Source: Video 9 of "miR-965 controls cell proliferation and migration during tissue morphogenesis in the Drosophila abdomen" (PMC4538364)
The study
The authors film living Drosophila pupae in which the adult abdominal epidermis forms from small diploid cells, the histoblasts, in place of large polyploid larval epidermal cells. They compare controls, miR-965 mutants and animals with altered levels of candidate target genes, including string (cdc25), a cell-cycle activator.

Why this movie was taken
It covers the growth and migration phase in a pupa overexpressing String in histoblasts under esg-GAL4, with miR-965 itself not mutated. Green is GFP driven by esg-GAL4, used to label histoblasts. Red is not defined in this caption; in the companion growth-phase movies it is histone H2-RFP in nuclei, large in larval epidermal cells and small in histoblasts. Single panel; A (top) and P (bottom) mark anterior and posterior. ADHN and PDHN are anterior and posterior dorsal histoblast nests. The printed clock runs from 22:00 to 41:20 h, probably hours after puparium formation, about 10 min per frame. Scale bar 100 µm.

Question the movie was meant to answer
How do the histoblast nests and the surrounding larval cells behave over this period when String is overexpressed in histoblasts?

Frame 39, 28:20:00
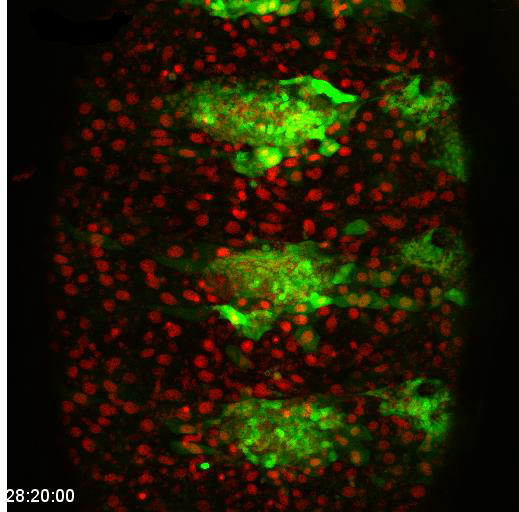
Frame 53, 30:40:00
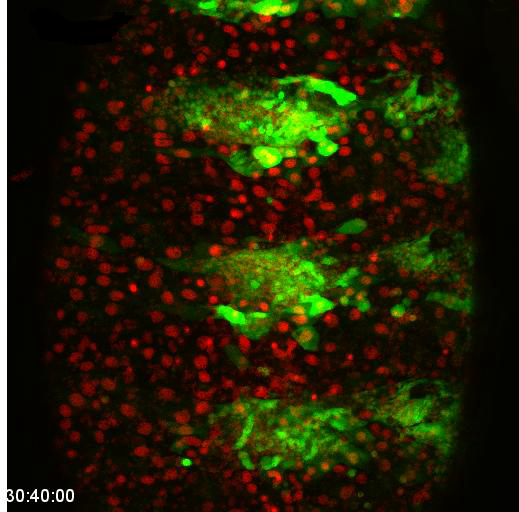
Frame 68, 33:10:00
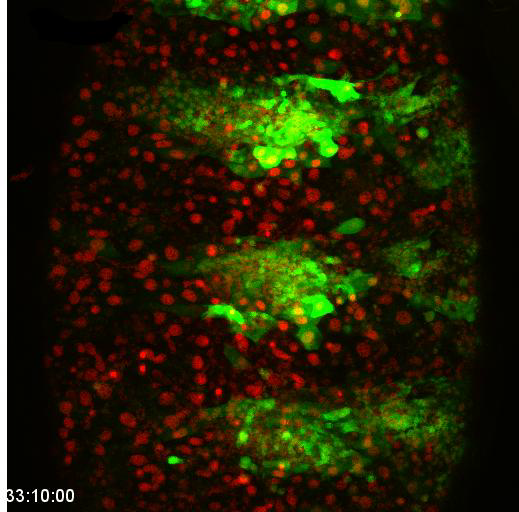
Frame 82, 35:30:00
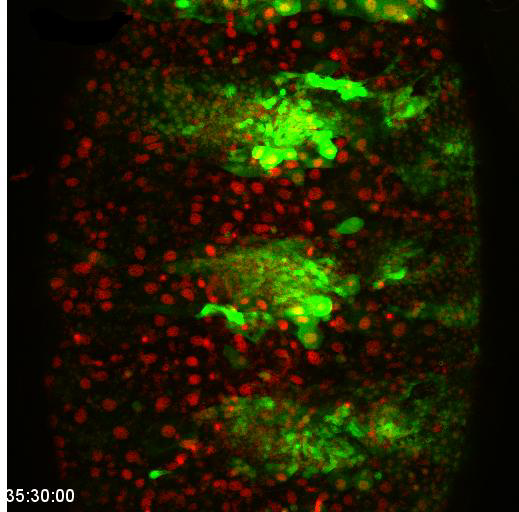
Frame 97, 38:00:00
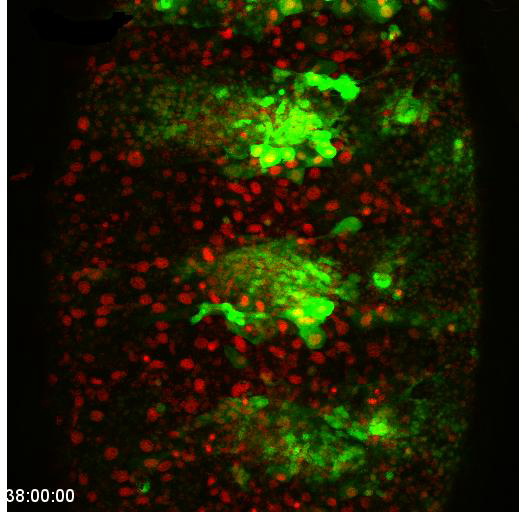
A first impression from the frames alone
Large-nucleated cells switch the driver up late and form persistent bright clusters at the nest edge. Seen: cells barely GFP-positive early become the brightest in the field and collect as rounded or polygonal cells with large H2-RFP nuclei. They remain while nearby larval cells disappear. Inference: GFP left over from an earlier state should fade, so expression or GFP stability rises. They may be larval cells that gain esg activity next to histoblasts, endocycling histoblasts, or larval cells retained because String or the driver state changes their death programme. Extra Cdc25 would not be expected simply to produce polyploid histoblasts, so cell identity is a real puzzle.

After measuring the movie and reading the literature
Old larval cells turn on histoblast driver late
In one fly pupa overproducing the cell-cycle activator String, some large larval-type skin cells beside the stalled histoblast nests slowly switch on the histoblast reporter and stay as bright clumps, an event the paper already describes for its microRNA mutant.

During metamorphosis small histoblasts should replace the large polyploid larval cells of the fly abdomen. In this String-overexpressing pupa replacement stalls, and bright clumps of large-nucleated cells build up at the rear edges of two nests. The tests that would name these cells (lineage label, DNA content, Esg and caspase stains) cannot be run on a movie, so identity and cause stay inferred.

What is seen is narrower than first written. Of 267 tracked large nuclei that start dark, 15 become clearly green, and 5 of those are followed through every stage from frame 1 to 117, for example 41 to 243 and 17 to 188 display counts. Nuclear size at the start is within the larval range in the four measured. These look like existing larval cells that gain reporter. But the brightest anterior cell was already green at frame 1, most rises begin well before frame 34, and I found no sign that green cells outlast others: 10 of 39 green and 13 of 35 non-green nuclei near nests were tracked to the end.

The same strict test finds 5 of 295 in the miR-965 mutant, 2 of 301 in the control, both probably overlap, and 0 of 257 in the rescue. With a weaker cut some control and rescue tracks also gain green (9 and 6, against 34 here), so the difference is one of degree, from one pupa each.

The source paper reports this event. Figure 3-figure supplement 2 shows large cells in the mutant that began dark and became green after touching histoblasts, and proposes driver induction in uncleared larval cells or fusion. Figure 5-figure supplement 2 prints stills of this very movie with the clumps, without comment.

Can the movie choose between the paper's two explanations? Only weakly. All 5 full tracks, and 5 of 5 in the mutant, rise gradually, which leans against fusion; 4 of 15 tracks here rise abruptly, but all are partial. Can it question the need for contact? Barely: 12 of 15 begin within 15 px of green tissue, 3 do not, and none of the 5 mutant cells do. An isolated green cell that I first took as support has no clear large nucleus and is withdrawn.

After other histoblast damage larval cells also persist, and share cells with adult nuclei, without an esg lineage label (PMC8126450). What remains new is small: an unremarked repeat in a String pupa and a time course. I put uncleared larval cells gaining driver activity at about 70%.

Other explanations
1. Fusion of LECs with GFP-positive histoblasts (the authors' second explanation), about 15%. For: 4 of 15 tracks gain over half their rise within 30 min, and PMC8126450 reports persistent LEC nuclei sharing cells with adult nuclei. Against: the 4 are partial tracks, while all 5 full-length tracks and 5 of 5 in the mutant rise gradually, <=25% per 30 min. Slow accumulation after fusion is not excluded.
2. Enlarged or endocycling histoblasts, about 7%. Against for the 5 full tracks: large and low-GFP at frame 1. Open for cells already green then.
3. Histoblasts over or under LEC nuclei in the projection, about 7%. For: brief spikes in track (320,306), the abrupt partial tracks and the 2 control hits. Against: polygonal green outlines round one nucleus.
4. Scaling, bleed-through or drift, about 1%.
String acting inside larval cells is not separate from the main account and cannot be tested here; the mutant lacks UAS-string, though string is raised there.

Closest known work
Nearest: PMC4538364, the source (opened). Same event, driver and two explanations, in the miR-965 mutant. Left as new: only that the String pupa shows it too (already visible in its printed stills) and the measured slow time course.
PMC8126450 (opened, passages): after UV damage to histoblasts LECs persist into the adult and share cells with adult nuclei; their large nuclei lacked an esg-GAL4 lineage label, so persistence need not bring driver activity. It cites Hayashi 1993 for large cells in escargot mutants (not opened).
PMC13615693 (opened, passages): lower Hippo signalling in LECs lets them persist; no esg switch-on in the passages read.
PMC11472926, PMC3314956, PMC2672598: seen only as search openings, not opened.

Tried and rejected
Isolated green cell at about (357,228), GFP 25 to 145 and 34-39 px from other green early on: dropped as evidence, because a closer look shows no clear large nucleus in it, so it may not be epidermal. 
Transverse row at y 300-312, 22 to 53 counts by frame 27 against a flat reference, falling to 44 by frame 54: real but weak, no cell identity test, not counted as switch-on; it may include faint cell processes. 
Weak gains far from green (>15 px): 11 of 34 here, 3 of 17 mutant, 0 of 9 control, 1 of 6 rescue; too few and from one pupa each. 
Match to the late control GFP band: by eye only, not measured, so not used as evidence. 
Red autoscaling: rejected, fixed overlay. 
Test relative to nest brightness: 9 hits in control, most ending at 57-73 counts while the nest fades 189 to 63; normalisation effect, 2 with absolute cuts. 
Selective survival: no sign, tracker too lossy.

